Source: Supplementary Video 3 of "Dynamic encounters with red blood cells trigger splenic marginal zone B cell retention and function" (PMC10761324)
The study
The authors use intravital two-photon microscopy of mouse spleen, with other methods, to study how marginal zone (MZ) B cells, which lie where blood percolates around the B cell follicles, detect exposure to blood.

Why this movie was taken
It is part of the basic description of the MZ in living mice. Cd19−/− mice, which lack their own MZ B cells, were reconstituted with Ub-GFP B cells 8–12 weeks earlier. Green: GFP+ B cells, including MZ B cells; very bright ones away from blue cells are most likely plasma cells. Blue: CTV-labelled naive B cells, marking follicles. Red: PKH26-labelled red blood cells (RBCs), only about 2% of all RBCs. After a title card, one field is shown and then replayed enlarged, with yellow lines for some RBC tracks; blue arrowheads are author-added pointers. The stack is 30 µm thick; the recording lasts 16 min, with a stack every 20–35 s (methods). Scale bar 50 µm.

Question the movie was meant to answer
How do RBCs move relative to GFP+ B cells near the follicle, and what, if any, spatial relationship do the two have over time?

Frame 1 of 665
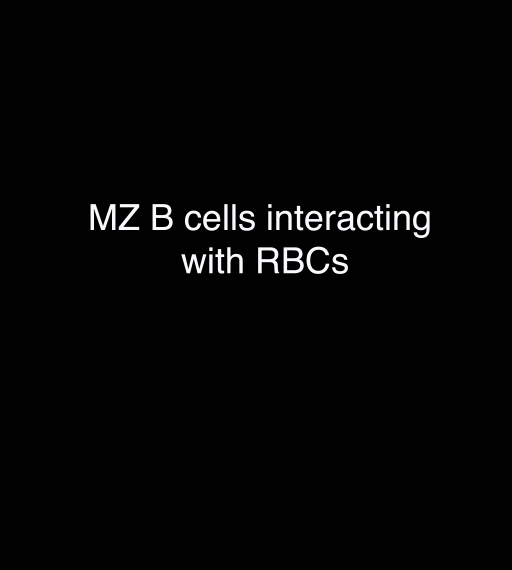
The spleen's marginal zone is a shell of tissue around the B cell follicles where blood leaves closed vessels. From other work, arterial blood empties into the marginal sinus and nearby open spaces, then percolates past macrophages, stromal cells and MZ B cells toward the red pulp and venous sinuses. MZ B cells stay there through integrins (LFA-1 and α4β1 binding ICAM-1 and VCAM-1) and S1P receptors, and they shuttle into the follicle to deliver captured antigen. This position lets them respond quickly to blood-borne microbes, and it should also expose them to flow and to collisions with RBCs.

Here the GFP+ B cells fill the MZ niche left empty in Cd19−/− hosts, CTV-labelled naive B cells mark the follicle, and PKH26-labelled RBCs report where blood travels. With only about 2% of RBCs labelled, each visible one stands for roughly fifty, so absence of label will not mean absence of blood. RBCs in fast flow may also move too far between stacks to be followed, which favours slow or held cells.

No tissue is shown yet: the frame is a title card, so the state of the cells is unknown. Its word "interacting" is the authors' reading; proximity within a 30 µm stack need not mean contact.

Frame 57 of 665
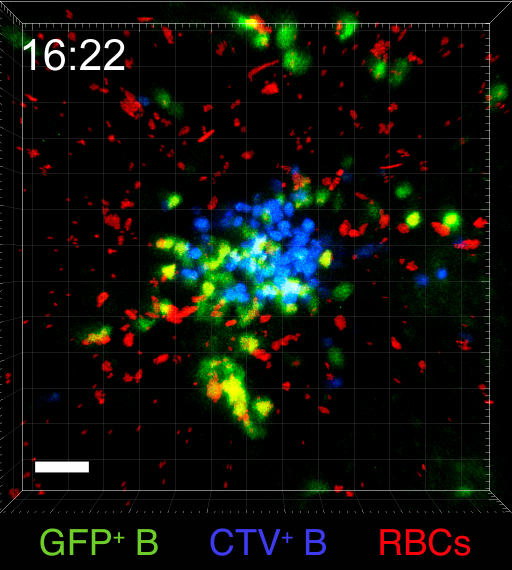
Blood is percolating through the tissue around this follicle while the B cells largely hold their territory. Over the 16 min on the clock, GFP+ B cells stay packed against one side of the CTV-labelled follicle and partly mix into its edge, as expected for MZ B cells. PKH26-labelled RBCs scatter outside and appear repeatedly among the GFP+ cells, but seldom over the CTV-rich core. Their pattern is largely replaced between views, suggesting open, fast turnover of RBCs past slower B cells. By 13:42–16:22 several RBCs lie along the outer GFP+ border, probably in blood-filled spaces; whether any are held there cannot be judged yet.

The very bright GFP+ cluster away from the follicle is most likely plasma cells, so its overlap with RBC signal should not count as MZ B cell contact. That overlap may also reflect depth projection or spectral bleed-through. The follicle becomes looser and sharper-edged as the other cells brighten and shift, more likely drift in depth than B cells leaving.

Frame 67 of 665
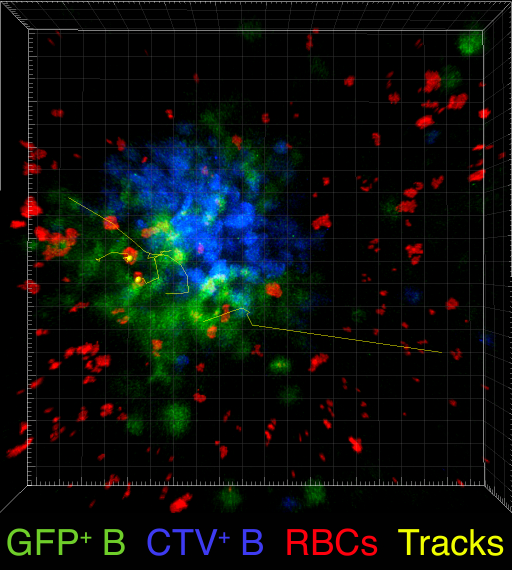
RBCs appear to slow and change direction as they percolate among the GFP+ B cells at the follicle edge. The same recording has restarted from its beginning in a view enlarged about 1.3-fold, so the difference from the last view is not new biology; the earlier clock shows one stack every 20 s. Two marked RBCs now sit within the GFP+ zone, and the drawn paths, which seem to include later positions, bend and double back there. Short, crooked steps would fit RBCs threading narrow gaps between B cells, macrophages and stroma, with brief lodging or adhesion as alternatives.

One path instead joins the zone to tissue well outside it in a single step of roughly 140 µm. That could be an RBC entering or leaving with faster flow, since its direction cannot be read yet, or a wrong link between two cells. RBCs among the B cells also tend to look rounder than the slivers outside, as slower cells would when caught in several optical slices. The authors chose these few tracks, so they cannot show how often RBCs slow down.

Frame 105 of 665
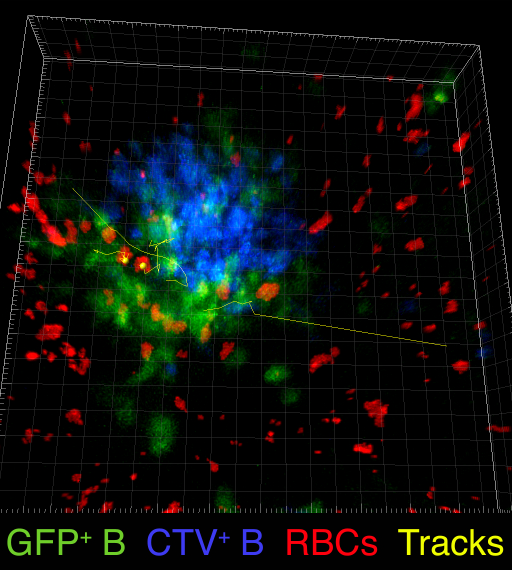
The two tracked RBCs stay among the GFP+ B cells while percolating blood replaces most RBCs around them. Much of this interval is the authors tilting the volume; the cells advance by one stack, or 20 s. Across that step one tracked RBC barely moves and the other shifts by less than a cell width, ending almost beside it. A neighbour just toward the outside and another at the opposite GFP+ flank also appear to remain.

This is not clearly slower than elsewhere. Only about a third of the distinct RBC signals can be found again within about 5 µm, and that share is similar in the GFP+ zone and in the surrounding tissue, although few RBCs in the zone could be scored. Narrow gaps between cells, lower local flow or brief adhesion could each hold the tracked pair, and one step cannot separate them.

More RBCs now lie in a row along the deeper GFP+ zone, probably carried in by percolating blood. However, the texture of the B cells and follicle changes in the same step, so a depth shift may have brought some into view. Overlap in the projection still does not prove contact.

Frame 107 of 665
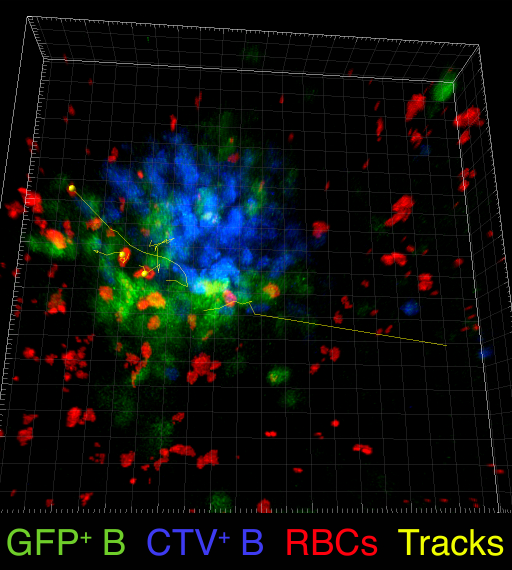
RBC retention is uneven among the GFP+ B cells: some RBCs stay while others beside them are replaced. Over one more stack, or 20 s, the two tracked RBCs remain in the GFP+ zone and each shifts by less than about a cell width. RBCs at the follicle border and the opposite GFP+ flank also appear to persist. The row deeper in the zone, however, has rearranged enough that its cells cannot be matched, so being in this zone does not by itself hold an RBC. Outside, the RBC pattern has again largely turned over, though roughly a fifth to a quarter of RBCs stay in place there too, much as in the zone.

A third tracked RBC now appears at the free outer end of a long path, where GFP+ signal is sparse. That end is therefore probably its start, predicting travel inward along the follicle border. Percolating blood may have delivered it there. Mixed flow and obstruction, or brief adhesion, could explain the uneven retention, but changing brightness of the B cells and follicle suggests some depth shift too.

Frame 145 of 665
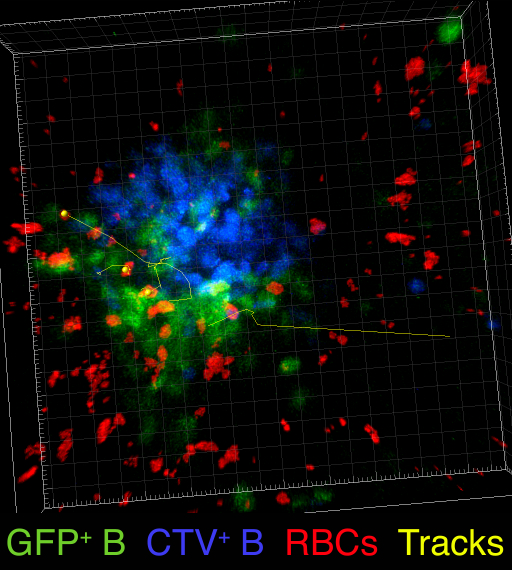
The cells do not visibly advance over this interval: the authors only tilt the volume, and the RBCs and B cells keep the same pattern, so it says nothing new about how long an RBC is retained. The third tracked RBC still sits at the outer end of its path, leaving its predicted inward travel untested.

The new angle does help with position. The two earlier tracked RBCs and several untracked ones remain among the GFP+ B cells as the view turns, which makes a purely accidental overlap at very different depths less likely, although a tilt this modest cannot show membrane contact. The bent RBC paths also change shape, so the RBCs probably moved through depth as well as sideways, as expected in a three-dimensional mesh of B cells, macrophages and stroma. Their small shifts judged from one view may therefore underestimate how far they moved.

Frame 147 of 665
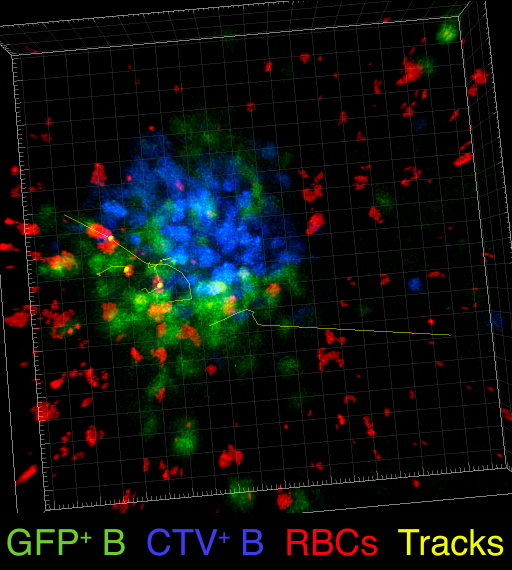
RBCs in the same small part of the MZ are travelling at very different speeds. The third tracked RBC has left the outer end of its path and moved inward along the follicle border by about 40 µm, or roughly four B cell diameters, as predicted. Over the same 20 s step, the second moves about a cell width toward the follicle and the first barely shifts. Bulk flow would probably carry the third through a more open channel, while narrow gaps or brief adhesion slow the others. The fast link is less secure, because the marker now lies at the edge of an RBC group where RBC signal was already present.

Several untracked RBCs also persist among the GFP+ B cells and at the opposite GFP+ flank, and some of the deeper row can be matched this time, so retention extends beyond the chosen tracks. Outside, most of the RBC pattern is again replaced, although about a third of RBCs keep their place, so lingering is not confined to the B cells. Sharper CTV+ cells and changing GFP+ brightness suggest a small depth shift.

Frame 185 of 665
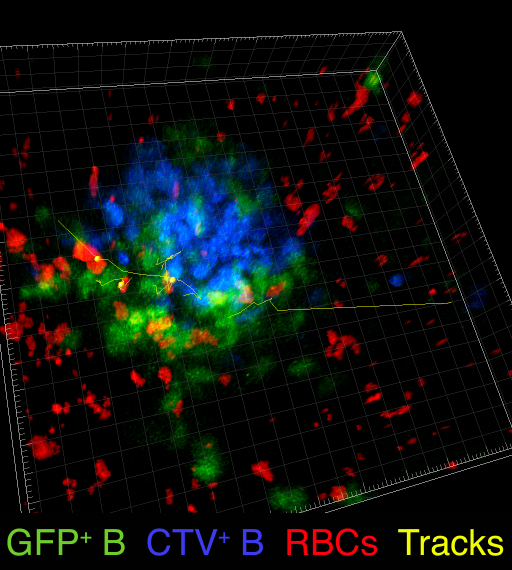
The cells do not visibly advance here: the authors tilt one stack further, so retention times stay as they were. What the tilt does add is depth. All three tracked RBCs stay beside the same GFP+ cells as the view turns, and the third still sits at the edge of its RBC group. That makes its position there more secure, though not the fast link that brought it in.

At the outer GFP+ flank, where the authors briefly place an arrowhead, RBC signal and a GFP+ patch partly slide apart, so some of their earlier overlap came from lying at different depths. They still adjoin, which would fit an RBC passing over or resting against B cells. In the middle of the zone, RBC signal stays over bright GFP+ cells, suggesting similar depths, although axial blur or bleed-through could add to this.

The second RBC's looping path flattens, so it probably wound through depth between cells, whereas the long outer path stays nearly straight, consistent with a less obstructed route.

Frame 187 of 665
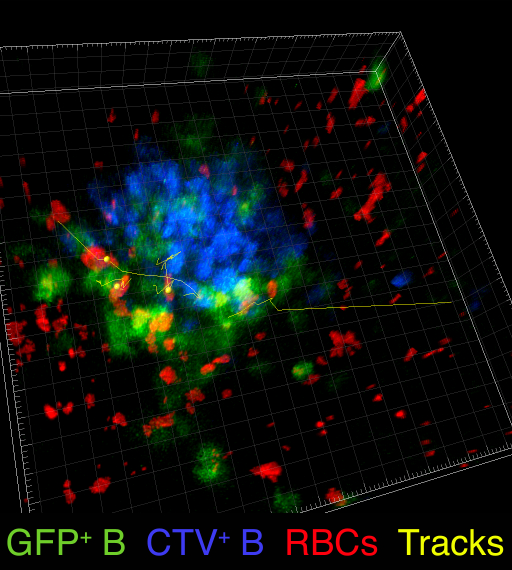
The third tracked RBC has slowed sharply after its fast entry, so one RBC can switch between flowing and lingering as it reaches the GFP+ cells. Over one more 20 s stack, it advances by no more than about one B cell width, against roughly four in the step before. The RBC nearest the follicle reverses its last step and moves back outward by a similar distance, while the other shifts less. Such back-and-forth motion fits jostling in tight gaps or a loose, brief tether better than firm arrest.

Retention also seems to end: RBC signal largely disappears from the outer GFP+ flank, and part of the deeper row is lost while its brightest group stays. However, the GFP+ cells at that flank change shape and brightness, so a depth shift could account for some of this. RBCs at the opposite flank persist. A new RBC group lies where the third RBC's path began, perhaps delivered by the same open blood channel.

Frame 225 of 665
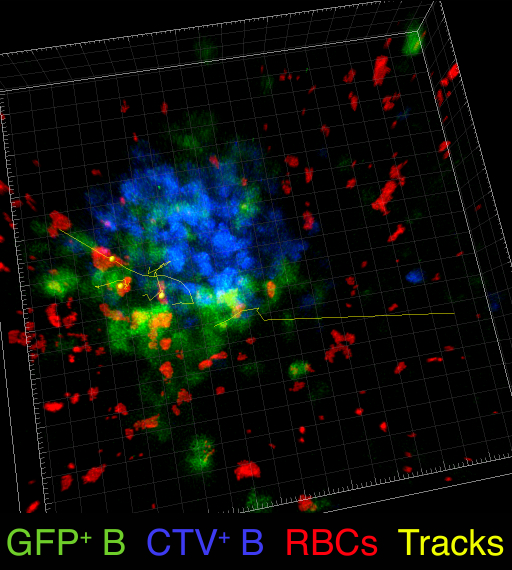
The cells do not visibly advance here: the authors only tilt the volume further, so retention times are unchanged and the third RBC's slowing still rests on one step. The new angle mainly clarifies the follicle. RBCs that overlay the CTV+ cells slide sideways against them as the view turns, so at least some lie above or below most of the labelled follicle cells. This supports percolating blood passing around the packed follicle, with much of the apparent overlap coming from projection.

By contrast, the three tracked RBCs and the bright group in the middle of the zone keep their GFP+ neighbours, which again suggests similar depths but not contact. At the outer GFP+ flank, where the arrowhead returns, only a trace of RBC signal remains over the GFP+ cell itself from this angle too. The earlier loss is therefore unlikely to be RBCs hidden behind that cell, though a depth shift remains possible; washing away by flow is the likelier cause. A pair of RBCs does lie close beside it, toward the outside, and the arrowhead points between the two. RBCs may thus be passing along this B cell in turn, though these need not be touching it.

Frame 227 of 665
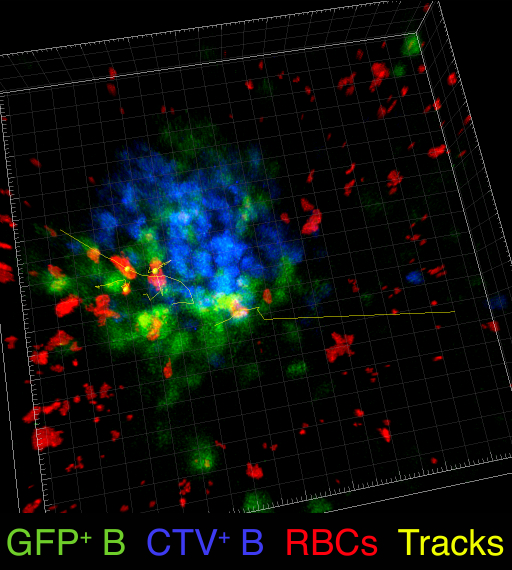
The tracked RBCs keep moving in fits and starts among the GFP+ B cells, so retention here looks more like repeated slowing than firm arrest. Over one more 20 s stack, the third RBC picks up again after its pause and moves inward by about 14 µm, somewhat more than a B cell width. The RBC nearest the follicle reverses once more and moves toward it by about two cell widths, while the first shifts less. The follicle-side link is uncertain, because the step is large for this cell and RBC signal there has become larger and could include a second cell.

The RBC group at the start of the third path is gone, and another RBC now lies along that path, perhaps carried down the same channel. The deeper row has thinned again, though its middle group and RBCs at the opposite GFP+ flank remain.

Most RBCs outside are replaced, but one group well away from the GFP+ zone also persists. Slow or obstructed flow can therefore probably hold RBCs without MZ B cells, so lingering alone does not show adhesion.

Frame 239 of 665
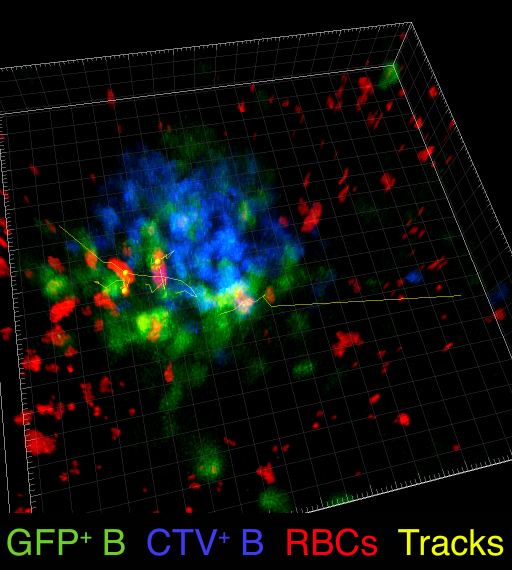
The cells do not visibly advance here: the authors only tilt the volume, so the RBCs' stop-and-go movement gains no new time point.

The new angle does help with the uncertain follicle-side link. The enlarged RBC signal there now stretches into two parts, one over GFP+ cells, where the track marker sits, and one nearer the follicle, where it overlaps CTV signal. This strengthens the suspicion that a second RBC lies at another depth, although a single RBC deformed in a narrow gap, or blurred in depth, could look similar. The last reversal could therefore partly reflect a switch between neighbouring RBCs.

A small piece of RBC signal also separates from the group around the third RBC, so that group probably contains several cells at different depths. RBC signal in the middle of the zone still stays over the same bright GFP+ cells, consistent with close proximity but not proof of contact.

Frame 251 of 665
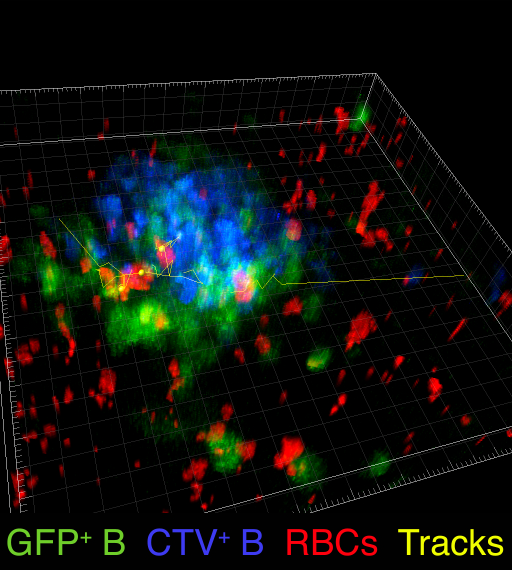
The third RBC keeps working inward along the follicle border while its two tracked neighbours linger, so RBCs only a few cells apart still move unevenly. Only the start of this interval seems to advance by a stack; the rest is tilting. In that step the third RBC moves about a B cell width, whereas the first and the follicle-side RBC shift little. RBC signal also remains at the opposite GFP+ flank and, reduced, beside the bright GFP+ cells in the middle of the zone.

Several RBC patches now border a GFP+ cell or small cluster well outside the follicle, possibly plasma cells. Percolating blood may have carried them there, showing that close RBC apposition is not confined to the MZ. However, nearby GFP+ cells sharpen or change shape in the same step, so a depth shift could also have revealed them. Large RBC groups along the outer GFP+ side are mostly replaced, consistent with continuing flow.

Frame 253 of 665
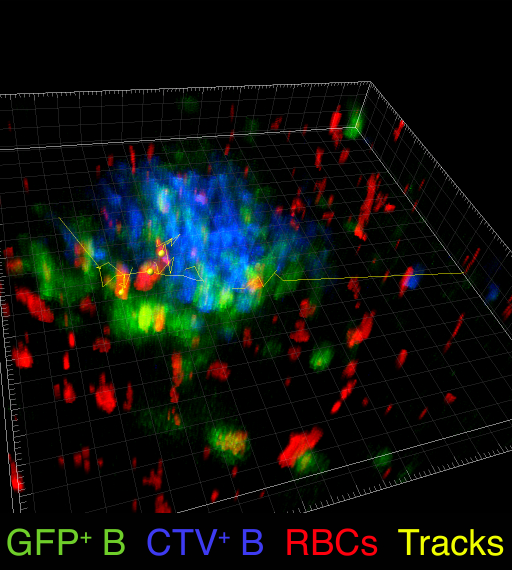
The third RBC advances again while the other two tracked RBCs hardly move, so stop-and-go percolation continues among the GFP+ B cells. Over one more 20 s stack, it shifts inward by roughly half to one B cell width. The crowded RBC signal around it has thinned into two distinct bodies, one under its marker and one under the first RBC's. Untracked neighbours have probably been carried off, and this track now follows a clearly separate object, so its identity is more secure.

RBC signal beside the bright GFP+ cells in the middle of the zone also persists. At the opposite flank, one patch is smaller and shifted and another is lost, though GFP+ cells change brightness there too, leaving room for a depth shift.

Outside, the patches bordering the possible plasma cells are no longer seen, leaving speckled overlap on the cells, while RBC signal stays beside a neighbouring GFP+ cell. Flow may have carried them off, or the cell may hide some of them at this angle, so how long such apposition lasts is open. A larger RBC group could equally have replaced the one beside that neighbour.

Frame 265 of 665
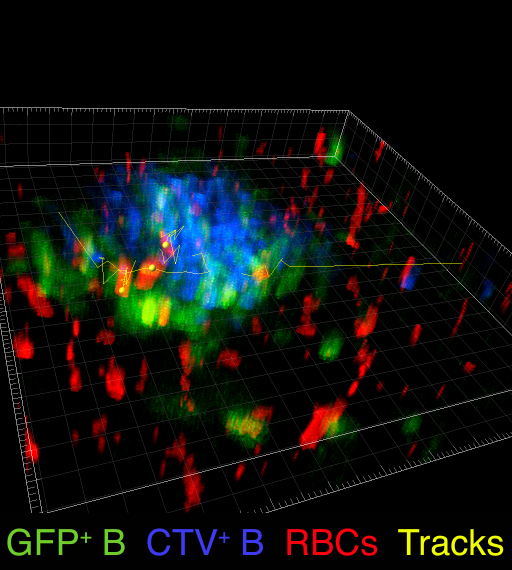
The cells do not visibly advance here: the authors only tilt the volume, so the stop-and-go movement of the tracked RBCs gains no new time point.

The turn does add to the picture at the possible plasma cell outside the follicle. RBC signal emerges at its far edge, while the speckled overlap stays on the cell. At least one RBC was therefore probably partly hidden by it and still lies close by. The speckles may be bleed-through or RBC material at the same depth. RBC signal beside the neighbouring GFP+ cell slides further across it, so those two lie at least partly at different depths.

In the MZ, the follicle-side RBC separates from the other two and overlaps CTV signal more, suggesting it sits at another depth, perhaps passing over or under the follicle edge. RBC signal beside the brightest GFP+ cells keeps its place, again consistent with proximity but not proof of contact.

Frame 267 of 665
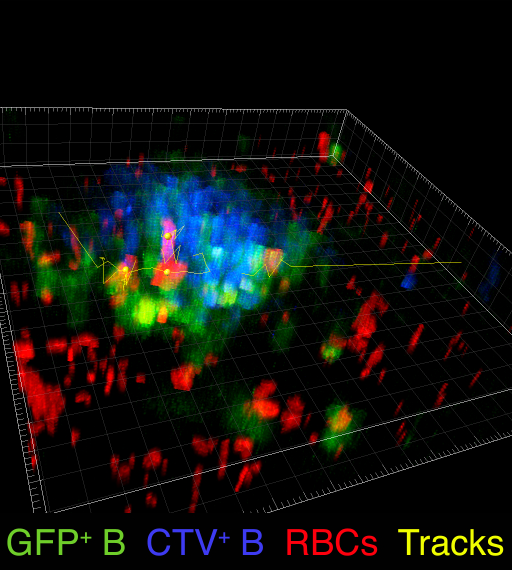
Stop-and-go percolation continues, but the RBCs swap roles: the third RBC moves inward along the follicle border by about one B cell width, and the first, previously the most stationary, now shifts at least as far. Its compact body has become fainter, scattered signal among the GFP+ cells, so it may have moved through depth between them, or the track may have switched to a neighbour. The follicle-side RBC stays near its place but overlaps CTV signal more strongly, so it may lie just over or within the follicle edge. An RBC beside the brightest GFP+ cells persists, making it one of the longer-held examples.

Outside, flow again replaces most RBCs, including a large group beside a GFP+ cell, which leaves only a smaller patch on it. Speckled overlap is also lost from the possible plasma cell as RBC signal appears at its edge. That cell's GFP dims in the same step, however, so a depth shift or reduced bleed-through could explain part of this.

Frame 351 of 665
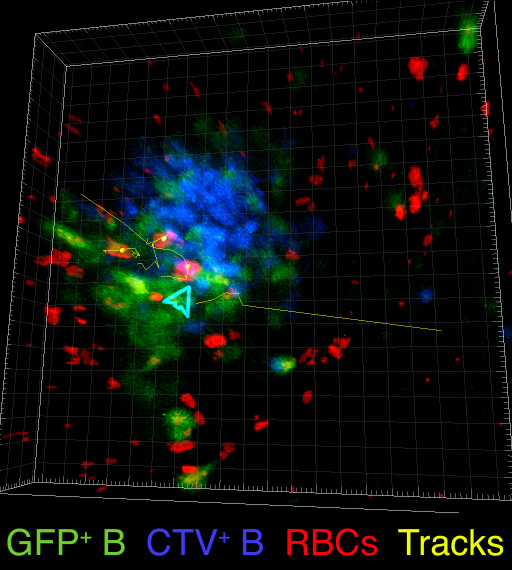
One RBC is staying beside the brightest GFP+ cell in the middle of the MZ while percolating blood replaces most RBCs outside. The authors point to it with an arrowhead. It remains through the turn to a nearly top-down view and two further stacks, and an RBC has held this place beside the same cell since frame 227, about 100 s earlier. With the angle so changed, chance overlap at different depths becomes unlikely, although contact remains unproven. A weak tether or a tight pocket could both hold it. Its bright GFP+ neighbour becomes elongated late on, so the B cells may be reshaping too, although a depth shift could contribute.

The third RBC rounds the bend of its path along the follicle border, now overlapping CTV+ cells. The first is again a compact body within its tight knot of track, so its scattered look at the last stack probably was not a lasting loss.

Outside, several RBCs border a sharpened, rounded GFP+ cell, possibly a plasma cell, and then rearrange around it. This again shows that apposition is not unique to MZ B cells.

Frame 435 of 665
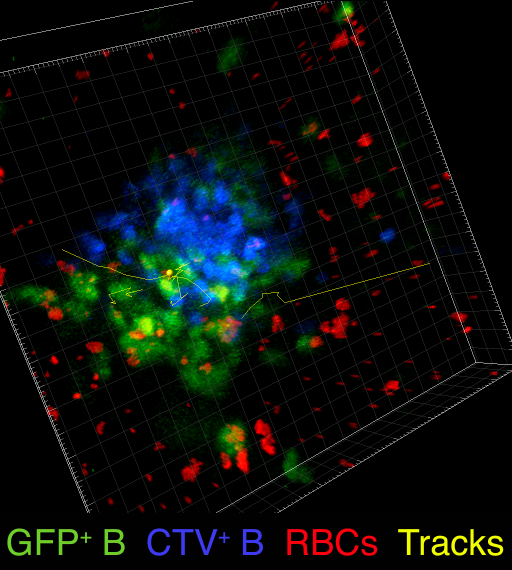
Retention of the tracked RBCs is reversible. Over the five stacks here, about 100 s, three RBCs stay marked until the last step, when only the follicle-side one remains, near the crossing of the paths at the follicle border. The third RBC had lingered against CTV+ and GFP+ cells. The first had shifted outward by roughly two cell widths, probably mostly through depth, and then stayed; both bodies are now gone. They had been followed for about 4 and 4.7 min, so such stays last minutes. Flow probably freed and carried them off, as expected for lodging or weak adhesion. However, B cell and follicle texture changes in the same step, so a depth shift could have removed them from view. The follicle-side track is less secure, because its marker drifts onto CTV+ cells with little RBC signal before returning to a small RBC signal.

The RBC the arrowhead marks stays beside the bright GFP+ cell through almost all of these stacks, making about 3 min since frame 227, with no track drawn on it. RBC signal still borders that cell at the end, but in several pieces, so replacement is possible. The cell soon looks round again, so its earlier elongation is weak evidence of reshaping. Outside, RBCs keep turning over.

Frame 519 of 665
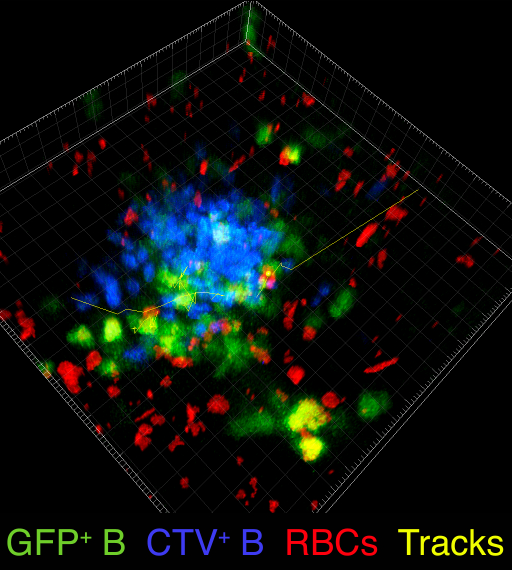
An RBC tracked for the first time is moving outward along the follicle border, which settles the direction I left open for the long straight path. The interval covers about 4 min: a dozen stacks pass quickly as new RBC sets come and go around the GFP+ B cells, and the last of the earlier markers disappears at the start. The new marker appears at that path's inner end, where GFP+ and CTV+ cells meet. At first no clear RBC signal lies beneath it, with one about a cell width away, so this first link is weak. From the next stack it rides on a distinct RBC, advances by short steps and now sits just before the long outer segment, where the authors' arrowhead marks it. This RBC therefore lingers for a few stacks and should soon leave, probably by slipping from narrow gaps into a more open blood channel. A large RBC signal beside it disappears in the last step, so a switch between neighbours cannot be excluded.

Another RBC signal stays over a bright GFP+ cell by the short outer track across several views, while most RBCs outside are replaced.

The very bright GFP+ pair well outside, probably plasma cells, now carries RBC-channel signal across whole cells. Bleed-through is likelier than captured RBCs. Changes in B cell texture suggest continuing depth drift.

